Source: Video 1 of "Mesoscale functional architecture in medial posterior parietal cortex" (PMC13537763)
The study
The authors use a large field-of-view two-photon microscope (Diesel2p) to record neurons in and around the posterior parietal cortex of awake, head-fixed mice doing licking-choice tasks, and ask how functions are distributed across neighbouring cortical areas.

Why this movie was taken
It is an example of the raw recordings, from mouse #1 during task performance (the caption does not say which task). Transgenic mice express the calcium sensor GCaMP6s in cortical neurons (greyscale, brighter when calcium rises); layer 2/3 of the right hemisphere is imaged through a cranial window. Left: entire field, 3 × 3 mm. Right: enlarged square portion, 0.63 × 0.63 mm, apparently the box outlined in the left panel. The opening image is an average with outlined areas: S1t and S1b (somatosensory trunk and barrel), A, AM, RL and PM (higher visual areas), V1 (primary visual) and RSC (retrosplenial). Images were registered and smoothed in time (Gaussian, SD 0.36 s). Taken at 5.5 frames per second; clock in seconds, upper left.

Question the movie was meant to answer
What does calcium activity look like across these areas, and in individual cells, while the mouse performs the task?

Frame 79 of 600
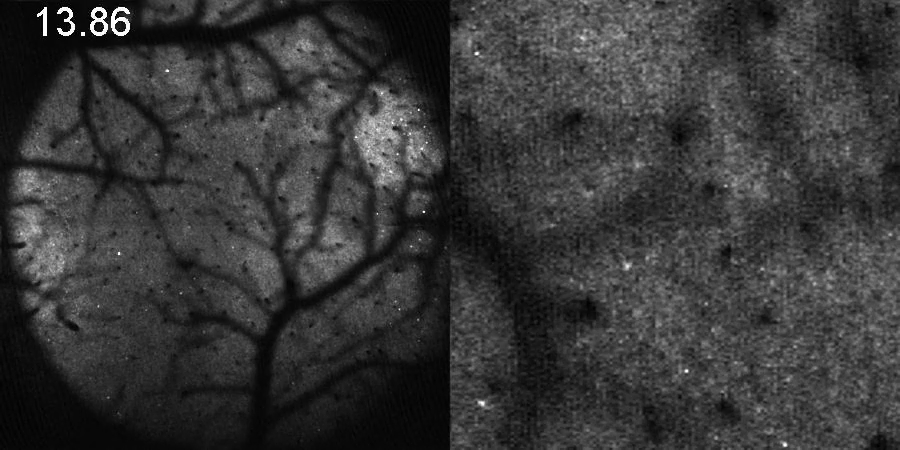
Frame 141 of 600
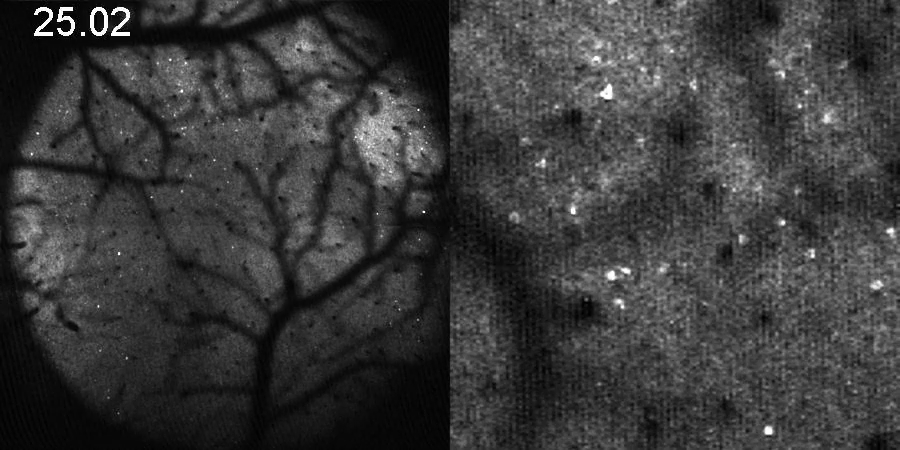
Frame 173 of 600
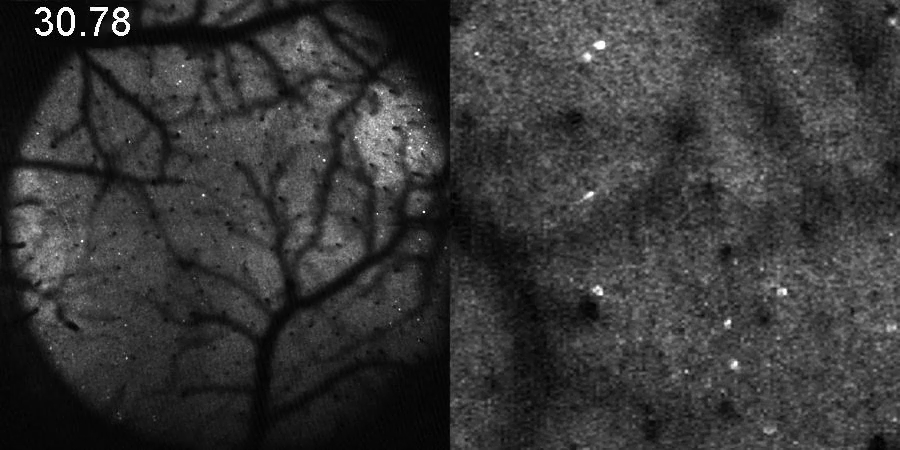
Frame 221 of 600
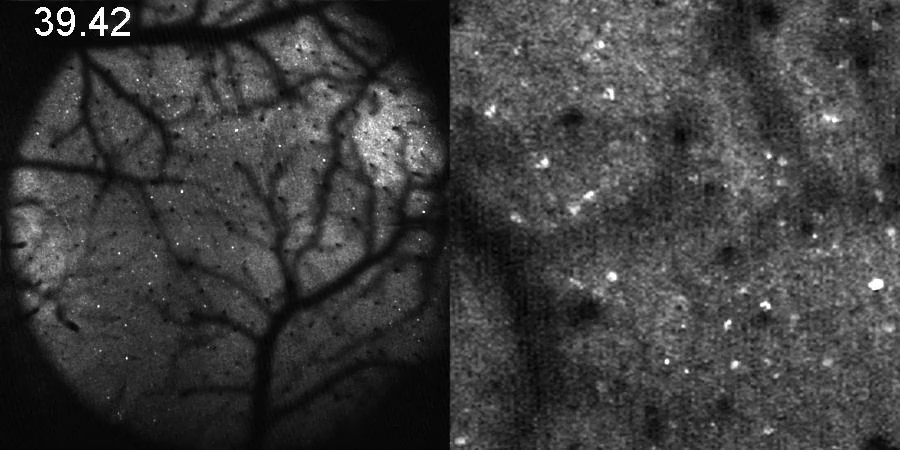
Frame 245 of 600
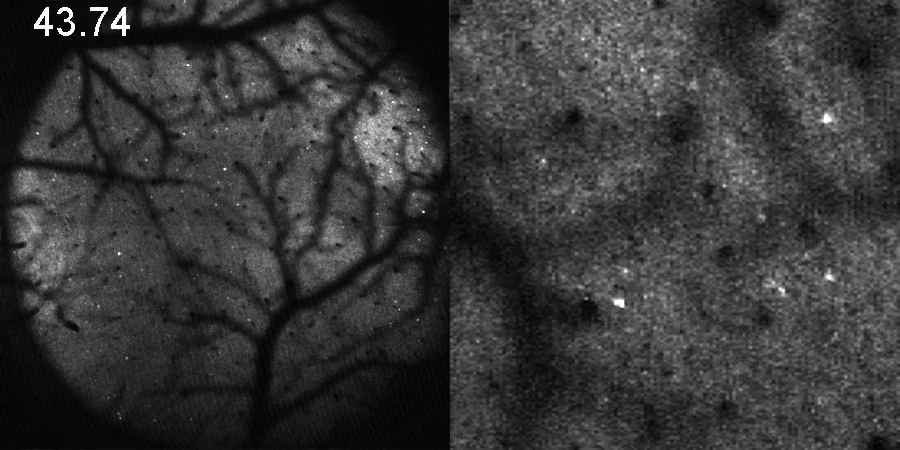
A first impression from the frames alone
Two nearly exclusive ensemble families alternate across swells, so the swells are not one generic arousal event. Seen: the population at about 1.6 s largely reassembles at 59.5 and 102.6-104 s. A different population returns, to varying degrees, near 25.6, 33.7, 52, 66, 73.6, 85 and 95.8 s. Compare frames 18, 329 and 581 with frames 141, 188, 299 and 471. Inference: a single licking or arousal drive should recruit overlapping cells each time. Near-exclusive sets fit discrete trial types, such as left versus right choice, or two behavioural states. Choice-selective sequences are known in mouse posterior parietal cortex, so the idea is plausible. The trials here are unlabelled.

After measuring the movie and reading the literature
Left and right licks light different cells
Ten marked bursts of brain-cell activity in one mouse split into two almost separate groups of cells, three matching choices of the left water spout and seven the right, as the authors' own averaged movie already shows.

A burst of cortical activity that returns every few seconds in a task could be one event, such as arousal or licking, or several that look alike in the mean. The first reader marked ten swells and sorted them into two nearly exclusive cell groups. The sorting holds, and the authors' averaged movie suggests why.

No lick log was available, so the trial labels below are inferred.

I measured 168 cells in the enlarged S1t/A panel; alignment is stable to 0.4 pixel and no frames repeat. With the reader's labels, correlations are 0.66 within the three-swell group, 0.36 within the seven-swell group and -0.16 between. Of 120 possible labelings this one ranks first. In a wider set of 13 swells, 25 and 28 cells recur in the two groups and 1 in both (4.2 expected; not significant at the strictest threshold). The account is incomplete: the second group is loose, the swell near frame 98 resembles the first only weakly, and six of six further surges fit neither well.

Video 3 shows left- and right-choice averages for the same mouse and aligns with Video 1 at zero shift. The match to its right-minus-left map has the expected sign in 10 of 10 swells. Of cells preferring the first group, 24 of 24 lean left; of those preferring the second, 23 of 26 lean right. Shifting the map destroys the match.

Video 3 also holds a sequence in visual areas locked to the natural video. It recurs eight times in Video 1, with swells about four seconds later, as the sampling period in the Methods predicts. Four right-group swells follow the video; five show no trace of it and are read as black-screen trials. Stimulus therefore does not set the group. If this is the vision task, outcome does not either. The black-screen swells are the fair test, since Video 3 averages only video trials: five of five match its right-choice cells (pooled rho 0.43; null maximum 0.21). The other swells may be part of that average.

What is seen is two cell groups matched to left- and right-choice maps. What is untested is whether choice, tongue movement, touch or posture drives them. Small axial motion is argued against but not excluded.

The paper reports this biology: choice neurons in S1t and A, and Video 3's magenta and green cells. Figure images could not be opened. What remains new is only the single-swell view of one clip.

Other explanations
1. One generic arousal or lick event recruiting the same cells: AB correlation negative, 1 shared recurrent cell. A shared neuropil component is not excluded. <2%.
2. Stimulus identity: right-choice swells occur on 4 video and 5 inferred black trials. Visual areas instead show video/right swells correlated with A (0.18) and not with black/right (0.00). <3% for the A/B split.
3. Outcome: if this is the vision task (not stated in the caption), B mixes 5 correct and 4 wrong trials, so outcome would not set the split. Not testable without the log. <=4%. Stimulus or outcome may loosen B: black/right within 0.38, video/right within 0.15, across 0.21.
4. Choice-linked axial motion exposing other cells: lateral shift at most 0.4 px; static texture AA 0.71, BB 0.68, AB 0.66. AB is slightly lowest and I had no known axial shift as positive control, so weak evidence only. ~3%.
5. Direction-specific movement, touch or posture rather than abstract choice: not separable; a refinement of left versus right.

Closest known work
PMC13537763 (opened): same mouse and field; separate left- and right-choice neurons in A and S1t. Left as new: only the single-swell view and inferred trial labels for Video 1.
PMC5663966 (opened at passages): 66% (652 of 991) of task-related mouse PPC neurons are choice selective, at varied times; joystick presses, not licks.
PMC6300355 (abstract only): choice-selective sequences in mouse PPC tied to position and heading; navigation.
PMC10645979 (abstract only): distinct populations for opposing lick directions, in frontal cortex and superior colliculus.

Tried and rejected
Drift, splicing, saturation: too small. Using every raw population peak as an event: several are not trial-timed, so swells were timed from Video 3's visual sequence and, separately, from the reader's own times. Windows starting at the inferred response onset keep the sign in 8 of 8 video trials but leave few active cells in one (4 cells, onset 216). Chance spatial match: rejected by shifted maps. Two families covering all surges: rejected (0 of 6 extra surges fit well). Exclusivity at z>5: not significant. Axial motion: argued against, not excluded.

